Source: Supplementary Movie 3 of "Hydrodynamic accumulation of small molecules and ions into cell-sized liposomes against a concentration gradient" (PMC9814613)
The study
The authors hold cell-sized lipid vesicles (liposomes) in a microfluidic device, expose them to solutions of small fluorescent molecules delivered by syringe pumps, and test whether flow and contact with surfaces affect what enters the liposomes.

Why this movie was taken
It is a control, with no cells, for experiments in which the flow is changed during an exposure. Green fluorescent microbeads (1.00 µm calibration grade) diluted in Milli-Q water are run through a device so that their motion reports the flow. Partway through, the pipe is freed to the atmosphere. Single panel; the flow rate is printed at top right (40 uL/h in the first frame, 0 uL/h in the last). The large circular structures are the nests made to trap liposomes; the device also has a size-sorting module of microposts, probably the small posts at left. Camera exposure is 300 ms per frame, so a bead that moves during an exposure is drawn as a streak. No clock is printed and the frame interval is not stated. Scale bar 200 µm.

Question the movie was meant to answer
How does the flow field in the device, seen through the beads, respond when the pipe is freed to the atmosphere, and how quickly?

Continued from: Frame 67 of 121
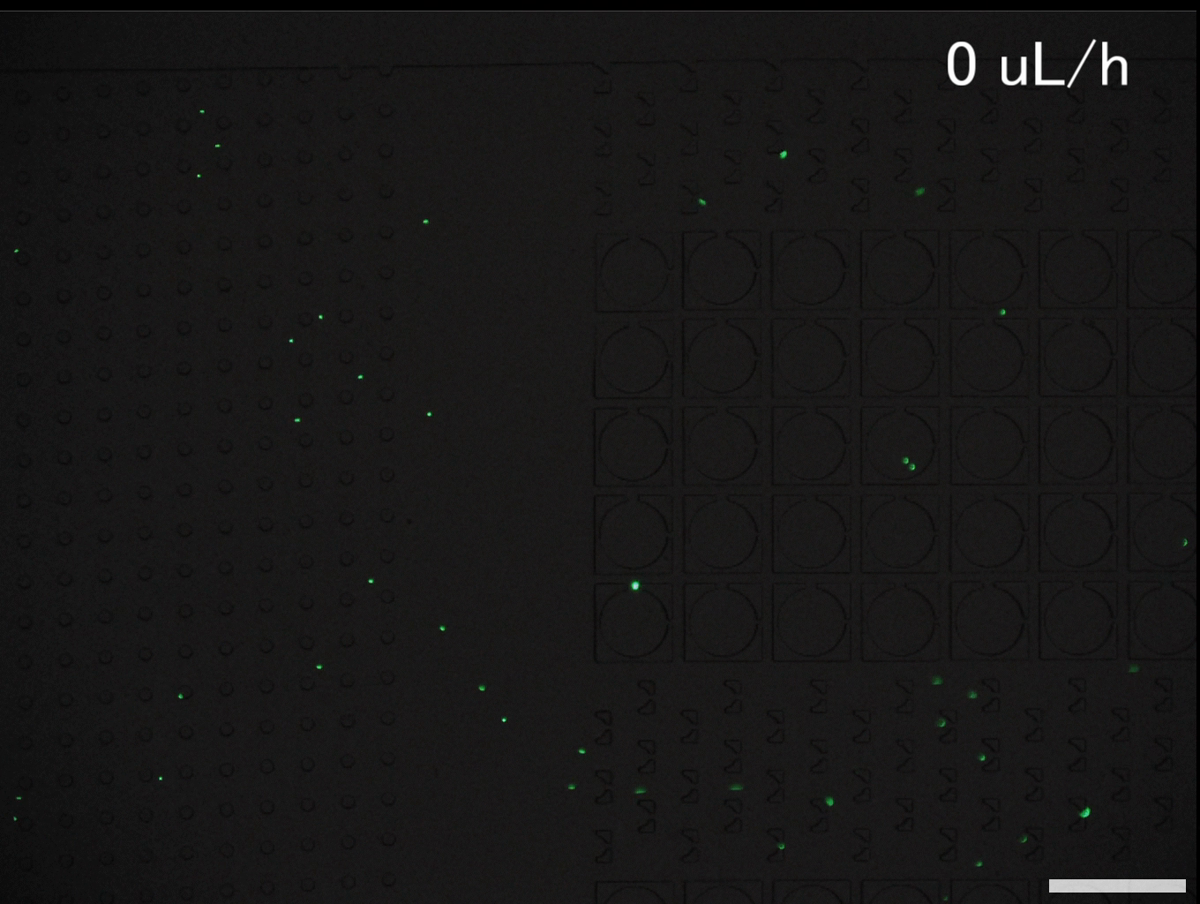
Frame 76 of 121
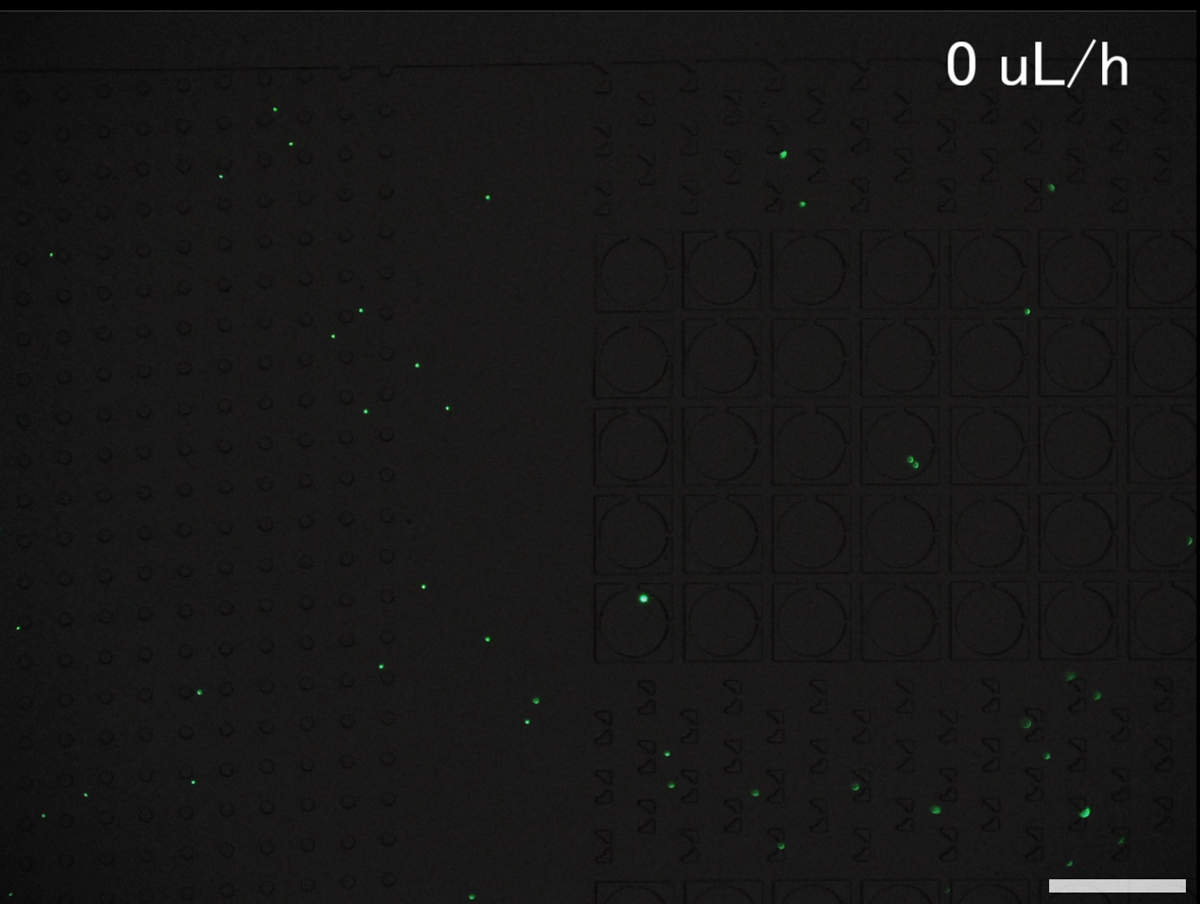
The stored pressure is still bleeding off and the water still creeps forward, but the fade is now gentler. Beads among the posts and in the gap advanced mostly about 9–14 µm per frame early in this interval and 6–10 µm late, a loss of roughly a quarter to a third. That implies a relaxation nearer 12–17 frames (about 11–16 s) than the earlier 10 frames. The tail could come from slowly recovering walls or trapped air, or from a small height difference.

The flow's geometry persists as it weakens: water in the angular-post regions carried several beads about 150–195 µm, while the brightest bead, slowing inside the bottom-row front nest, moved only about 20 µm and the third-row pair 5–7 µm.

The pair's drift is near 1 µm/s, barely above what Brownian motion could add. Small dye molecules, which typically diffuse at hundreds of µm²/s, would probably reach a liposome there mainly by diffusion, although the device has not stopped.

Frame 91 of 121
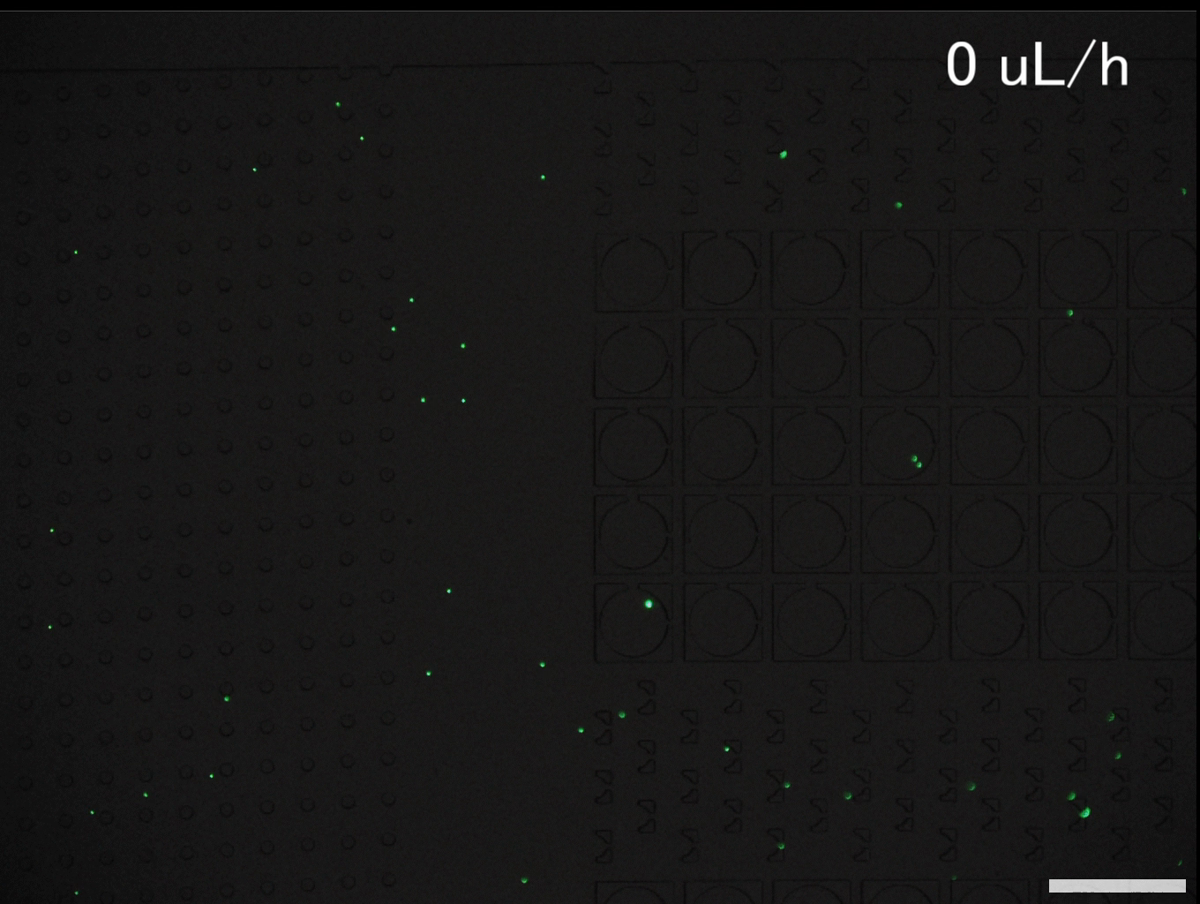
The device is still venting its last stored pressure. Beads among the posts and in the gap keep stepping forward without reversing, at roughly 6–9 µm per frame early in this interval and 4–5 µm late. Their loss of about 30% over the interval implies a relaxation near 35 s, about four times the earlier 9 s, so a single exponential draining to zero, as I suggested at frame 67, no longer fits. Slow recovery of walls or trapped air, or a small height difference, would each leave such a tail. No abrupt step marks the pipe's release.

The paths still spread around the nest block. Several beads among the angular posts travelled 130–200 µm, whereas the brightest bead sank only about 11 µm deeper into its nest and the third-row pair shifted about 5 µm in the direction it was already drifting, no more over this interval than Brownian motion could produce for 1 µm beads. For liposomes in such pockets, small dyes would probably arrive almost entirely by diffusion, while the gap, near 4–7 µm/s, is not yet still.

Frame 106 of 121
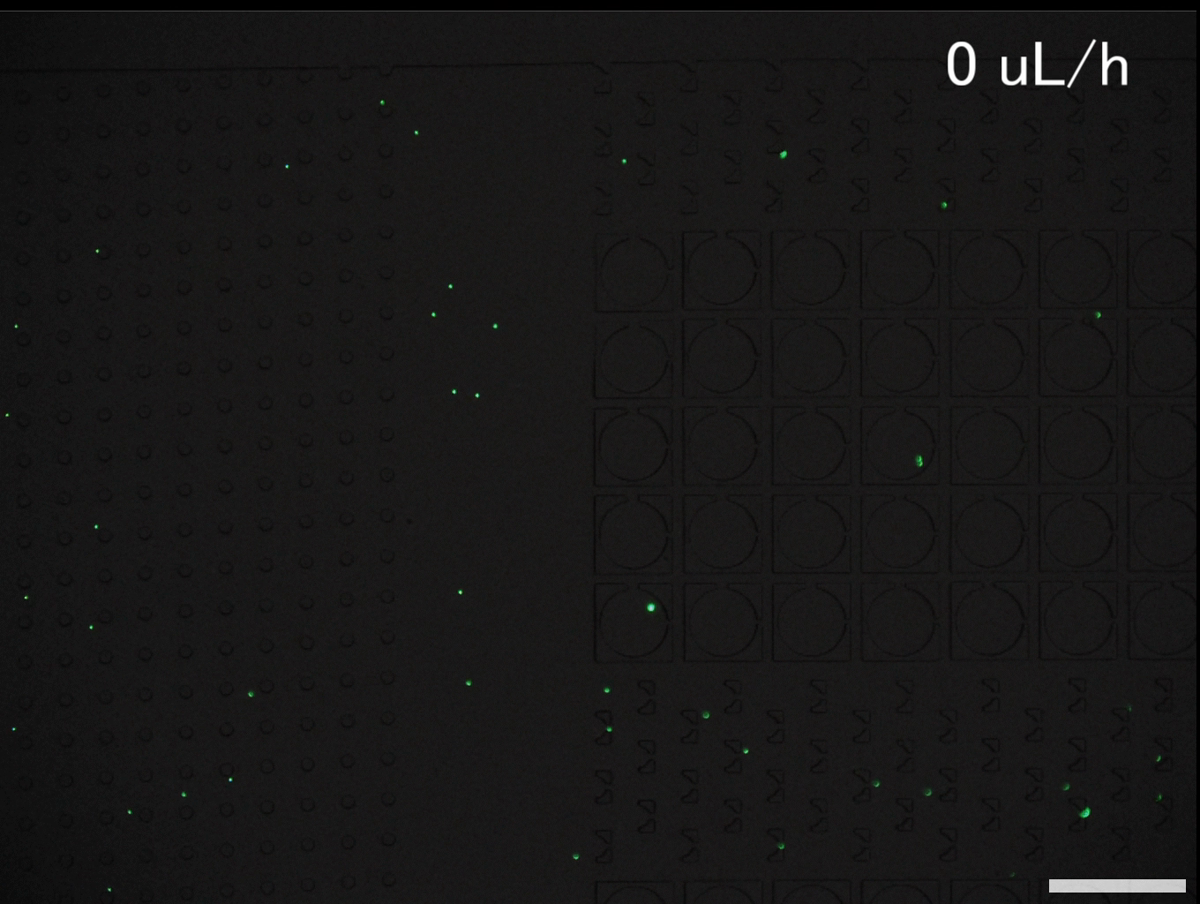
The device has left its fast-draining phase and is creeping toward a nearly constant leak. Beads in the gap and among the posts still step forward, mostly about 3–5 µm per frame (roughly 3–5 µm/s, about 3% of the pumped speed). Tracked beads lost only about 10–25% over the interval, less than in the one before. This flattening shifts the odds toward a small height difference or another steady drive, although very slow recovery of walls or trapped air remains possible.

The remaining flow still parts around the nest block. One bead sped up as it reached the bottom front corner, and several between angular posts covered about 115–140 µm, whereas one headed nearer the middle of the block's front advanced only about 16 µm. Inside nests, the brightest bead sank about 6 µm and the third-row pair drew together and shifted about 4 µm, again in their earlier directions; Brownian motion could explain either step alone, less easily the repeated direction. Trapped liposomes would probably sit in nearly still solution there, while the surroundings keep slowly renewing. The flow has not fully stopped.

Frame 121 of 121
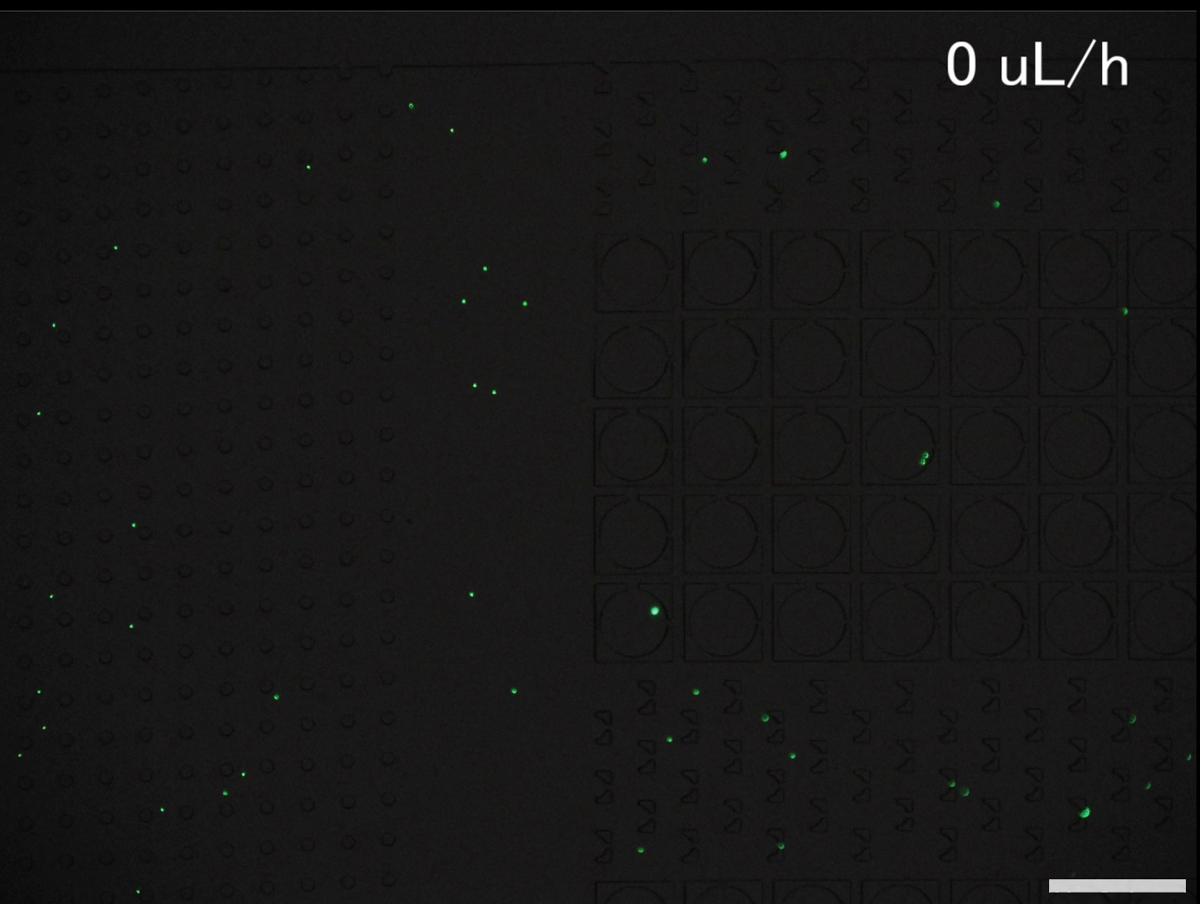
The device ends the movie on a small, nearly constant leak rather than at rest. New beads still arrive from upstream, and those in the gap and among the posts step toward the nests at mostly 2–4 µm per frame (roughly 2–4 µm/s, about 2–3% of the pumped speed). Some tracked beads slow and as many hold or gain speed, with no common decline, so the plateau is real on this timescale. The whole fade fits one relaxation of about 8–9 s settling onto a constant flow of about 3–4 µm/s. A small height difference or another steady drive is the simplest cause, though very slow recovery of walls or trapped air could look alike.

Water still bypasses the nests, carrying beads 55–130 µm between angular posts. The brightest bead crept another 7 µm or so deeper into its nest, and the third-row pair reoriented and shifted about 8 µm, both in the direction they had been moving. Since frame 67 the pair has drifted about 23 µm, several times what Brownian motion should give, so a trickle of perfusion probably persists in the nests.

Over the visible record, flow decays over tens of seconds without reversing. The cut hides the release, so its effect and exact delay remain unproven. Nest liposomes would probably receive small dyes mainly by diffusion.

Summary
The device holds no cells. Its stand-in for the cells' environment is water, traced by 1 µm beads, flowing past posts toward liposome nests. Under pumping (frames 1 to 42, about 38 s at steps of roughly 1.0, 1.0, 1.0 and 0.7 s inferred from the 300 ms streaks), flow was steady, mostly about 100–190 µm/s in the gap and faster in the lanes. Nests took in water at the mouth, slowed it in the chamber and expelled it through a side slit, where the outflow split between the next nest and the lane below. After the label changed to 0 µL/h, at a probable cut between frames 42 and 43, water still moved forward at near-pumped speed (44–45). It then slowed about fivefold by frame 59 (about 14 s), streaks shrank to near-dots by frame 67 (about 21 s), and flow levelled off near 3 µm/s by frames 100–121, the end coming about 72 s after the change. No lasting reversal appears. Stored pressure draining from soft walls, tubing or trapped air probably explains the decay; in other syringe-pump systems the settling time ranges from seconds to hours depending on compliance and resistance (PMC10673418).

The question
Largely answered for the decay, not for its cause. The flow field weakens everywhere together, without reversing and while keeping its pattern around the nests, as viscous flow losing its drive should. The fall starts within the first second or two of the new clip and follows a relaxation of about 8–9 s: about a fifth of pumped speed is left at 14 s, about a tenth at 21 s, and a nearly constant 2–3% from about 50 s on. So flow falls greatly but never fully stops. The movie does not show when the pipe was freed. The cut hides any delay, times rest on the stated exposure, and without a pump stop with the pipe closed, release cannot be separated from stopping the pump.

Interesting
First, the pumped nests are unequally supplied: one bead was skimmed off a wall into a mouth, another passed several mouths untouched, and outflow entered later nests. Downstream liposomes might see delayed or altered solution. I am fairly confident of the routes, less of the effect; a dye front timed nest by nest would test it.

Second, flow inside a nest is sheared: neighbouring beads separated as one sped toward the slit. Liposomes may feel different membrane stress by position. In the paper's Supplementary Movie 1, beads still enter by the mouth and leave through the slit with a small liposome resting at it, so such a liposome does not stop perfusion; a larger one might, and mapping flow around liposomes of several sizes would show this.

Third, nests were not perfectly still late on. From frame 67 to 121 the brightest bead moved about 45 µm inward and the third-row pair about 23 µm in one direction, more than Brownian motion would give, although single intervals looked ambiguous. Slow perfusion by the residual leak is likely, with settling possible. Small dyes would still arrive mainly by diffusion. Levelling inlet and outlet, or adding a valve, would test whether a height difference drives the leak.

